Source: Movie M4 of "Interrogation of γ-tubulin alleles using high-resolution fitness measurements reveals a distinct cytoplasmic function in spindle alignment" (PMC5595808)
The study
The authors compare budding yeast carrying point mutations in γ-tubulin that mimic phosphorylation with wild-type cells, using genetic interaction screens and live imaging of the mitotic spindle.

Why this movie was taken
It is one of a set (M2–M5) cited for wild-type cells, as the reference for the γtub-Y362E mutant movies (M6–M9). The cells were chosen to represent different pre-anaphase spindle lengths; which length this one represents is not stated. The spindle pole bodies, at the two ends of the spindle, carry Spc42-Cerulean (bright spots, shown in grey). The green and red circles appear to mark the two tracked poles; which colour is the old or new pole is not stated. The magenta line is probably the hand-drawn bud neck. Spinning-disk confocal Z-stacks were taken every 10 s for ten minutes at 25 °C; the printed clock runs from 10 to 610 s. No scale bar.

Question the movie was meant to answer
How do the position of the two spindle poles, and the length and orientation of the spindle relative to the bud neck, behave over ten minutes in a wild-type cell?

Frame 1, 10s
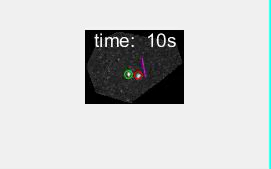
Budding yeast divides with a closed nucleus, so its spindle forms inside the nuclear envelope between two spindle pole bodies embedded in that envelope. γ-Tubulin complexes nucleate microtubules from both faces of each pole. Nuclear microtubules attach to kinetochores or overlap at the midzone to set spindle length, while cytoplasmic microtubules reach the cortex and bud neck. Other work shows that the Kar9–Myo2 pathway guides cytoplasmic microtubule ends along actin toward the bud, and dynein pulls on them from the cortex. Together they place the spindle at the neck and align it, normally with the old pole toward the bud. This wild-type cell shows how steady that positioning is when γ-tubulin is normal, the baseline for judging Y362E.

At the start the poles have already separated: Spc42 marks two distinct foci, so a short bipolar spindle has probably formed, although its microtubules are unlabelled. The separation is roughly half the drawn neck's length, which fits a pre-anaphase spindle. Both poles lie on the same side of the neck, presumably in the mother. One pole sits close to one edge of the neck and the other trails behind, so the spindle is already roughly aligned with the mother–bud axis, though off-centre to the opening.

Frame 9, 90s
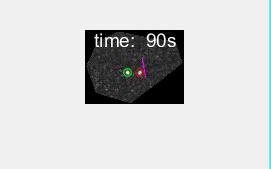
The spindle is pivoting at the neck while staying in the mother, held dynamically rather than locked in place. The neck-proximal pole does most of the moving: it nears the neck at 20 s, swings out to the neck's edge at 30 s, sweeps half a neck length inward to sit almost at the neck line by 50 s, then swings back almost as far within 10 s and partly recovers by 90 s. The axis turns by 30–40° with each big swing, while the trailing pole shifts much less. Fast sweeps in both directions suggest that cytoplasmic microtubules on the leading pole repeatedly gain and then lose, or switch, a cortical attachment. Kar9–Myo2 guidance or dynein could supply that pull, but neither is labelled.

Pole separation grows by about half up to 50 s, then falls back to roughly a quarter above its starting value. That reversal argues against anaphase elongation. Midzone and kinetochore forces may be fluctuating, though tilt in depth could contribute if these are projections. By 90 s the spindle points more squarely through the neck than at the start.

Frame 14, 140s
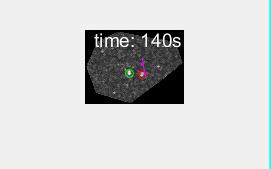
The spindle has quieted into a short rigid bar that shifts as a unit, so external pulling and internal length control look separable here. Pole separation stays nearly constant from 90 to 140 s, without the earlier stretch and recoil, which fits pre-anaphase metaphase: outward midzone motor force is probably balanced by tension from kinetochore microtubules on still-joined sister chromatids.

The axis only rocks by several degrees, back and forth, and keeps pointing roughly through the neck. Between 120 and 140 s both Spc42 foci move toward the neck together, by about a quarter of the spindle's length, leaving the leading pole very close to the neck line but still on the mother side and near one edge. Because the trailing pole follows equally, a net force on the whole spindle and nucleus is likely, perhaps from cytoplasmic microtubules of the leading pole pulled toward the bud or neck. Pushing from the mother cortex behind, or drift of the whole cell against the drawn neck, could look similar.

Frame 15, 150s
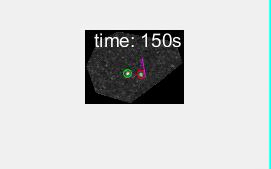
The spindle stays parked beside the neck, and its advance seems to have paused rather than continued through the opening. Both Spc42 foci slip back toward the mother, the trailing pole by roughly a tenth of the spindle's length and the neck-proximal pole by less. This gives back only part of the 120–140 s approach, and the spindle's axis barely turns. The leading pole remains in the mother, close to one edge of the neck.

A weakened pull on the leading pole's cytoplasmic microtubules, or a brief pull or drag from the mother side, could produce this small retreat, but a single 10 s step this close to tracking error cannot tell them apart. The slight increase in pole separation is also within that uncertainty, so it is not evidence of anaphase. The near-constant length still fits a metaphase spindle whose outward and inward forces are balanced.

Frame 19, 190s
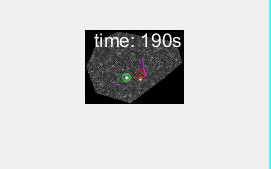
The spindle stays short and on the mother side, but it no longer moves as a rigid unit along a fixed axis: it rocks one way, then overshoots the other. By 160 s the leading Spc42 focus moves slightly toward the neck's middle and the trailing focus dips sideways, tilting the axis inward by roughly 10°. By 180 s the leading pole has swung back out, and at 190 s it lies just beyond the level of the neck's edge, about half a spindle length sideways from its 160 s position, so the axis aims past the opening. The trailing pole ends displaced parallel to the neck by roughly 30% of the spindle's length. Unbalanced, short-lived cytoplasmic microtubule contacts probably swing the poles, though nuclear drag or whole-cell motion could contribute.

Pole separation dips by 10–15% at 180 s and recovers, with no sustained growth, so internal length control still looks pre-anaphase.

At 190 s the leading tracking circle sits nearer the neck's middle, but the visible focus remains close to where the 180 s circle lay. The circle implies renewed inward tilt, which the focus does not yet show.

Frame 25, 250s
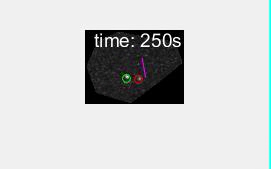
The leading pole swings in and out beside the neck while the trailing pole moves little, so the wild-type cell is still hunting for alignment rather than committing to passage into the bud. By 200 s the leading Spc42 focus has moved inward, supporting the renewed tilt left open at 190 s, and it stays there at 210 s. It swings out past the neck's edge at 220 s, back inside at 230–240 s, and out again by 250 s, turning the axis by 20–30° each time. The spindle ends aimed just past the neck's edge. Each swing takes one step or so, as expected if cytoplasmic microtubules on that pole repeatedly catch and lose a neck or bud contact; sideways nuclear motion could contribute.

Neither pole drifts steadily away from the neck, although the last outward swing leaves the leading pole about a tenth of a spindle length farther back than at 200–240 s. Pole separation shortens by roughly 10%, within earlier fluctuation and open to depth tilt, so anaphase has not begun.

The foci match the preceding frames' circles through these swings, so the circles run about one step ahead here, which explains the mismatch at 240 s.

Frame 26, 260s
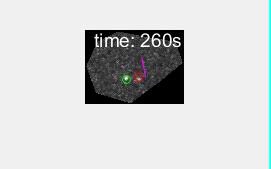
The spindle keeps its aim just past the neck's edge and hardly moves in this step, so the outward swing reached at 250 s persists. The leading Spc42 focus slips slightly back from the neck, and the trailing focus shifts by about a tenth of the spindle's length, deeper into the mother and sideways. The axis turns inward by only about 5°. The tracking circles show a larger inward turn, of about 15°, but the foci sit closer to the 250 s circles, so that turn is not yet supported. A brief balance of cytoplasmic microtubule pulls, or simple nuclear drag, would hold the spindle like this; a change this small cannot be separated from tracking error.

Pole separation is essentially unchanged and both poles remain in the mother, so the spindle still looks pre-anaphase. The stronger-looking trailing focus appears along with a raised background, so it is not evidence of added Spc42.

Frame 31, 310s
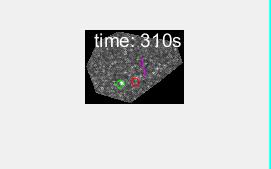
The spindle first tips back toward the neck opening and then withdraws into the mother, and for the first time the trailing pole leads a sustained move. By 270 s the axis has turned inward by about 15°, from aiming past the neck's edge to aiming at or just inside it, as a fainter leading focus moves in and the trailing focus shifts sideways. From 270 to 300 s the trailing Spc42 focus backs away from the neck by roughly 40% of the spindle's length, while the leading pole follows less than half as far and the axis keeps its angle. Cytoplasmic microtubules on the trailing pole have probably been captured and pulled by the mother cortex while neck- or bud-side pull on the leading pole weakened. Pushing against the neck side or nuclear motion could do the same.

Pole separation grows by about 20% from 260 to 300 s, slightly beyond what it lost before 250 s. The trailing pole's pull, metaphase length fluctuation or a change in depth tilt could each explain this, and it is far from anaphase elongation.

At 310 s the trailing focus has not moved further and no clear focus marks the leading pole, so the continued retreat shown by the circles is provisional.

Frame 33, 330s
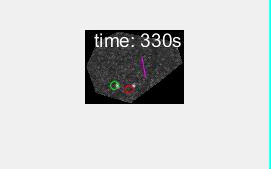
The spindle keeps withdrawing into the mother and now turns off the neck axis, so this wild-type cell tolerates a sizeable aiming error before anaphase. Between 320 and 330 s the leading Spc42 focus makes the larger move, roughly 30% of the spindle's length, about equally sideways past the neck's edge and deeper into the mother. The trailing focus backs away by a little under a fifth of the length. The axis turns by 10–15° and now points well outside the opening. The leading pole has probably lost its neck- or bud-directed cytoplasmic microtubule hold while mother-side pulling persists; sideways pushing or nuclear motion remain possible.

Pole separation barely changes while the whole spindle moves and turns, again fitting a force-balanced metaphase spindle.

The 320 and 330 s foci lie near the preceding frames' circles, so the circles still run one step ahead. That supports the retreat left provisional at 310 s. The further turn implied by the 330 s circles still needs confirmation.

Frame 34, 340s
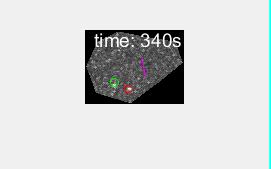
The spindle backs deeper into the mother and swings further off the neck axis, confirming the turn left open at 330 s. The Spc42 foci now sit almost where the 330 s circles were, strengthening the reading that the circles run one step ahead. Both poles move away from the neck in this step: the leading pole by roughly a third of the spindle's length, partly sideways, and the trailing pole by about a fifth. The axis turns by 10–15° and now aims well past the neck's edge.

Because both poles retreat while the leading one also swings sideways, mother-side cortical pulling on cytoplasmic microtubules is probably acting with little opposing hold from the neck or bud. Pushing or nuclear movement could contribute. Pole separation hardly changes, so this remains a repositioning of a pre-anaphase spindle. The 340 s circles imply more tilt, driven by the trailing pole, but that still needs confirmation from the foci.

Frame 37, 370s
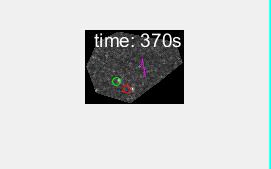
The spindle stops withdrawing and pivots further off the neck axis, so its worst aim in this stretch comes from the trailing pole. That Spc42 focus confirms the turn left open at 340 s: it shifts sideways, parallel to the neck, by 350 s, then jumps roughly a third of the spindle's length sideways and back toward the neck by 360 s. The axis turns by about 30°, then recovers by roughly 15° as the leading pole moves about a third of a spindle length neckward by 370 s. The trailing pole has probably swapped a rear cortical hold for one on the mother's side; nuclear rotation could look similar.

Pole separation seems to dip by 10–20% and recover as the poles move one after the other, again arguing against anaphase. The 360 s dip is approximate because the leading focus is faint.

The foci again match the preceding frames' circles, supporting the one-step lead. The leading pole's fallback implied by the 370 s circles is unconfirmed.

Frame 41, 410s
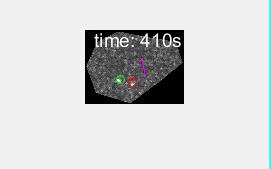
The spindle makes its largest single correction so far: the leading pole swings back toward the neck after first falling further off axis. Its Spc42 focus drops back about a third of a spindle length by 380 s, confirming the fallback left open at 370 s, and drifts on sideways by 390–400 s. The axis is then about 20° further off aim than at 370 s, roughly 60° from the mother–bud direction.

Between 400 and 410 s the leading pole jumps roughly 70% of a spindle length neckward and inward, while the trailing pole follows by only about 15%. The axis recovers about 35° but still points outside the opening. Because the leading pole moves farther, a cytoplasmic microtubule on it was probably recaptured and pulled from the neck or bud, by dynein or Kar9–Myo2. Release of a mother-side hold or nuclear rotation could contribute.

Pole separation ends 10–15% shorter, partly perhaps from depth tilt, so even this swing brings no anaphase elongation.

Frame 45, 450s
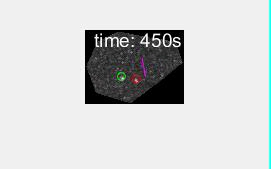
The spindle now recovers position more than aim: it slides back toward the neck almost as a unit, undoing part of the earlier withdrawal. After little net change to 420 s, the leading Spc42 focus advances steadily through 450 s, while the trailing focus moves neckward mostly after 430 s, when both foci are weak. By 450 s the leading pole has covered roughly 40% of a spindle length and the trailing pole about a third. The leading pole's gap to the near neck edge shrinks by about a third, yet the axis turns by less than 10° and still aims outside the opening.

A renewed neck- or bud-directed pull on the leading pole's cytoplasmic microtubules probably tows the whole spindle, continuing the recapture proposed at 410 s. Nuclear drift, or pushing from the mother cortex behind, could also produce this parallel motion.

Pole separation shows no net change from 410 to 450 s, so a force-balanced, pre-anaphase spindle remains likely. The 450 s circles suggest further movement toward the opening, still unconfirmed by the foci.

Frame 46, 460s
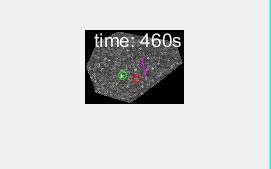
The trailing pole slides sideways within the mother toward the level of the neck opening, while the leading pole cannot be read in this step. The trailing Spc42 focus moves about 20% of a spindle length parallel to the neck and lands where its 450 s circle was, confirming that part of the move left open. The leading pole has no focus clearly above background, either in its circle or at its 450 s position, so it cannot be said whether the whole spindle has slid or only turned about that pole.

Mother-cortex pulling on the trailing pole's cytoplasmic microtubules or nuclear drift could move it this way. A continuing bud- or neck-directed pull on the leading pole would also fit, but only if that pole had moved too. Pole separation cannot be measured reliably here, and nothing suggests anaphase. The missing leading focus comes with a raised background and does not show Spc42 loss.

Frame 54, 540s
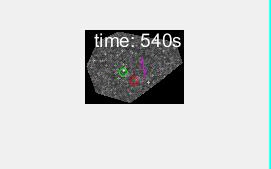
The spindle loses its recovered aim mainly because the trailing pole swings sideways while the leading pole hovers near the neck's edge. At 470–480 s the leading Spc42 focus is clear beside the edge and the axis is still only about 20° off the neck's perpendicular. By 510 s it has turned about 30° further, as the trailing pole moves parallel to the neck and the leading pole slips back; the leading pole then returns to the edge and the axis recovers by roughly 15° by 530 s. Over the whole interval the trailing focus shifts by about 40% of a spindle length, mostly parallel to the neck. A cytoplasmic microtubule from the trailing pole has probably caught the mother cortex to the side; nuclear rotation could look similar.

Between 530 and 540 s the circles show both poles backing into the mother, but the trailing focus barely moves and the leading pole is unclear, so this retreat is not supported. The foci fall further behind the circles, by about two steps from around 510 s, so the circles cannot time these moves. Pole separation fluctuates without sustained growth, so the spindle still looks pre-anaphase.

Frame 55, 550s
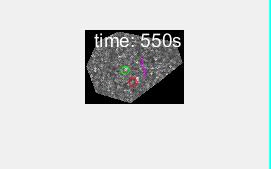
The spindle holds its place beside the neck's edge, and no retreat into the mother is seen at either pole. The leading pole shows a bright Spc42 focus close to the edge, almost exactly where it was last clear at 530 s, so it has probably not moved far. The trailing focus, weaker here, shifts by about 15% of a spindle length toward the neck. The axis is now roughly 10° further off aim than at 530 s, because the trailing pole has continued to drift sideways, and it still points outside the opening.

A steady neck- or bud-directed hold on the leading pole's cytoplasmic microtubules could anchor it while the trailing pole shifts under a separate cortical pull; a small nuclear rotation would look similar. The leading circle lies deeper in the mother than the focus, but the circles still run ahead of the Spc42 signal, so this does not place the pole there now.

Pole separation is nearly unchanged from 530 s, so the spindle still looks pre-anaphase.

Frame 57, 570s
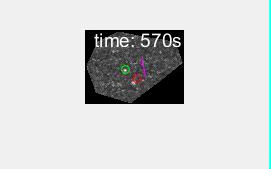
The spindle pivots about a nearly stationary trailing pole, as the leading pole alone swings off axis and away from the neck. Its Spc42 focus moves over two steps, weak at 560 s but clear at 570 s, covering about 40% of a spindle length, partly deeper into the mother and partly sideways past the neck's edge. The axis turns by about 20° and is now nearly 70° off the neck's perpendicular, the worst aim of the recording so far. The circles show the opposite swing at this moment, but they run about two steps ahead: the clear 570 s focus lies where the leading circle was at 550 s. The quieter background at 570 s makes the foci stand out without implying added Spc42.

The leading pole has probably lost a neck- or bud-directed cytoplasmic microtubule hold, or been pulled from the mother cortex, while the trailing pole stays restrained; nuclear rotation about that pole could contribute. Pole separation hardly changes and both poles remain in the mother, so the spindle still looks pre-anaphase.

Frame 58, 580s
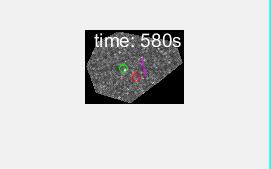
The trailing pole holds its place in the mother while the leading pole's position becomes unreadable, so the spindle shows no firm movement in this step. The trailing Spc42 focus shifts by less than a twentieth of a spindle length, although its circle moves about a fifth of a spindle length deeper into the mother. The retreat suggested by tracking is therefore not supported, and this pole probably remains restrained by balanced cytoplasmic microtubule pulls or by nuclear drag.

The leading pole has no clear focus, either in its circle or where its bright focus lay at 570 s. The circle would put it back neckward by roughly 40% of a spindle length, perhaps through a regained microtubule hold at the neck or bud. This swing is unconfirmed, and because the circles run ahead of the foci it may not have happened yet. The raised background could hide a dim or defocused pole, so this is not Spc42 loss.

Pole separation cannot be measured from the foci here; the circles put it within about 10–15% of its 570 s value, inside earlier fluctuations. Nothing indicates anaphase.

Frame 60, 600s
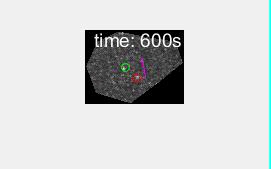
The spindle has regained its position beside the neck's edge while its trailing pole stays nearly fixed, so the leading pole's neckward swing left open at 580 s is now supported. A bright Spc42 focus appears close to the neck's edge at 590 s, just outside the leading circle. By 600 s both poles show foci in their circles, and the leading focus lies almost where the 580 s circle placed it. A renewed neck- or bud-directed hold on that pole's cytoplasmic microtubules could explain the recovery, as could release of a mother-side pull.

The 590 s circles aim the spindle inside the opening, but the bright focus does not support this turn; by 600 s the axis still points outside. The trailing focus shifts by only about a tenth of a spindle length over the interval, and pole separation is essentially unchanged. Near the end of the recording, the spindle remains mobile, in the mother and probably pre-anaphase.

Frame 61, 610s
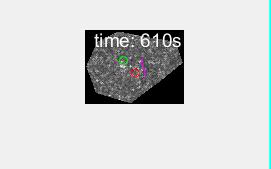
The recording ends with the spindle still in the mother and the trailing pole creeping sideways again, while the leading pole drops from view. The trailing Spc42 signal, now a broad patch, moves by about 15–20% of a spindle length, mostly parallel to the neck. Its circle moves almost half a spindle length the same way, so the focus supports only part of that slide. The leading circle holds no clear focus, and a raised background may hide a dim or defocused pole. The trailing pole may again be drawn by a side contact with the mother cortex, but a turn of the nucleus would look similar.

Over ten minutes this wild-type spindle repeatedly pivoted, retreated and recovered without a pole firmly crossing the neck. Pole separation averaged about 60–65% of the neck's length in the first minutes and about 75% in the last, a slow net lengthening of roughly 20% beneath the fluctuations. Other work reports that wild-type pre-anaphase spindles lengthen slowly, by about 0.15 nm/s (PMC7895971). Changing depth tilt could account for part of it, but there was no anaphase elongation.

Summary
Budding yeast builds its spindle inside the intact nucleus. Other work shows that kinetochore and midzone microtubules set its length, while cytoplasmic microtubules, through Kar9–Myo2 and dynein, position it at the bud neck (PMC3983083). Here only the poles are visible, through Spc42, so these forces are inferred.

At 10 s a short bipolar spindle lies in the presumed mother beside one neck edge, roughly aligned with the mother–bud axis. The neck-proximal pole swings in and out, almost reaching the neck at 50 s. The spindle moves almost as a bar toward the neck at 120–140 s, then rocks until about 260 s. It tips inward at 270 s, withdraws, and turns far off axis by 400 s. A large neckward swing at 400–410 s and a parallel slide to 450 s recover much of the position. The trailing pole's sideways shift from about 480 to 510 s spoils the aim again. The leading pole then swings off by 570 s and is back beside the neck's edge by 590 s. Pole separation fluctuates and slowly rises, but anaphase elongation never begins.

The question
The movie answers this partly. Position is clearest: both poles stay on one side of the neck line, closest at 50 and 140 s, farthest away at about 340–400 s, and nearer again from 450 s. Orientation is also readable: the axis lies about 15–20° from the neck's perpendicular at 10 s, about 60° at 400 s, about 20° at 450–480 s and nearly 70° at 570 s.

Separation rises from about half the neck's length at 10 s, and 60–65% on average over the first three minutes, to about 75% at the end, roughly 20% over ten minutes. The final frame's value is unreliable because the leading pole is unclear. The tracking circles match the Spc42 foci until about 170 s, run one step ahead until about 480 s and two steps ahead by about 510 s; the wild-type movies M2, M3 and M5 show a similar late lead. Late event times are therefore uncertain by about 10–20 s. Depth tilt and late noise limit precision, and one cell cannot define wild-type behaviour.

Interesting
First, length seems separable from position: the spindle moves almost as a unit at 120–140 and 410–450 s with little length change. External forces may move spindle and nucleus together. Confidence is moderate; label microtubules and the nuclear envelope, and compare *dyn1Δ* and *kar9Δ* cells.

Second, the poles take turns moving. The neck-proximal pole dominates the early swings, the 400–410 s recovery and the 550–570 s pivot, while the trailing pole leads the 270–300 s retreat and the sideways shift after 480 s. Each may gain and lose its own cortical contacts. Confidence is moderate for the alternation, low for the cause; image Kar9, dynein and microtubules with an old-pole marker.

Third, alignment worsens while the spindle slowly lengthens. Other work finds that pre-anaphase wild-type spindles lengthen by about 0.15 nm/s, and that many are not well aligned even when Kar9 is already asymmetric (PMC7895971), so poor aim may be ordinary at this stage. Cell rotation beneath the apparently fixed neck line could mimic the turn, and changing depth tilt part of the lengthening. Confidence is moderate for both trends in projection, low for their meaning; track a septin-marked neck in three dimensions through anaphase in many cells.

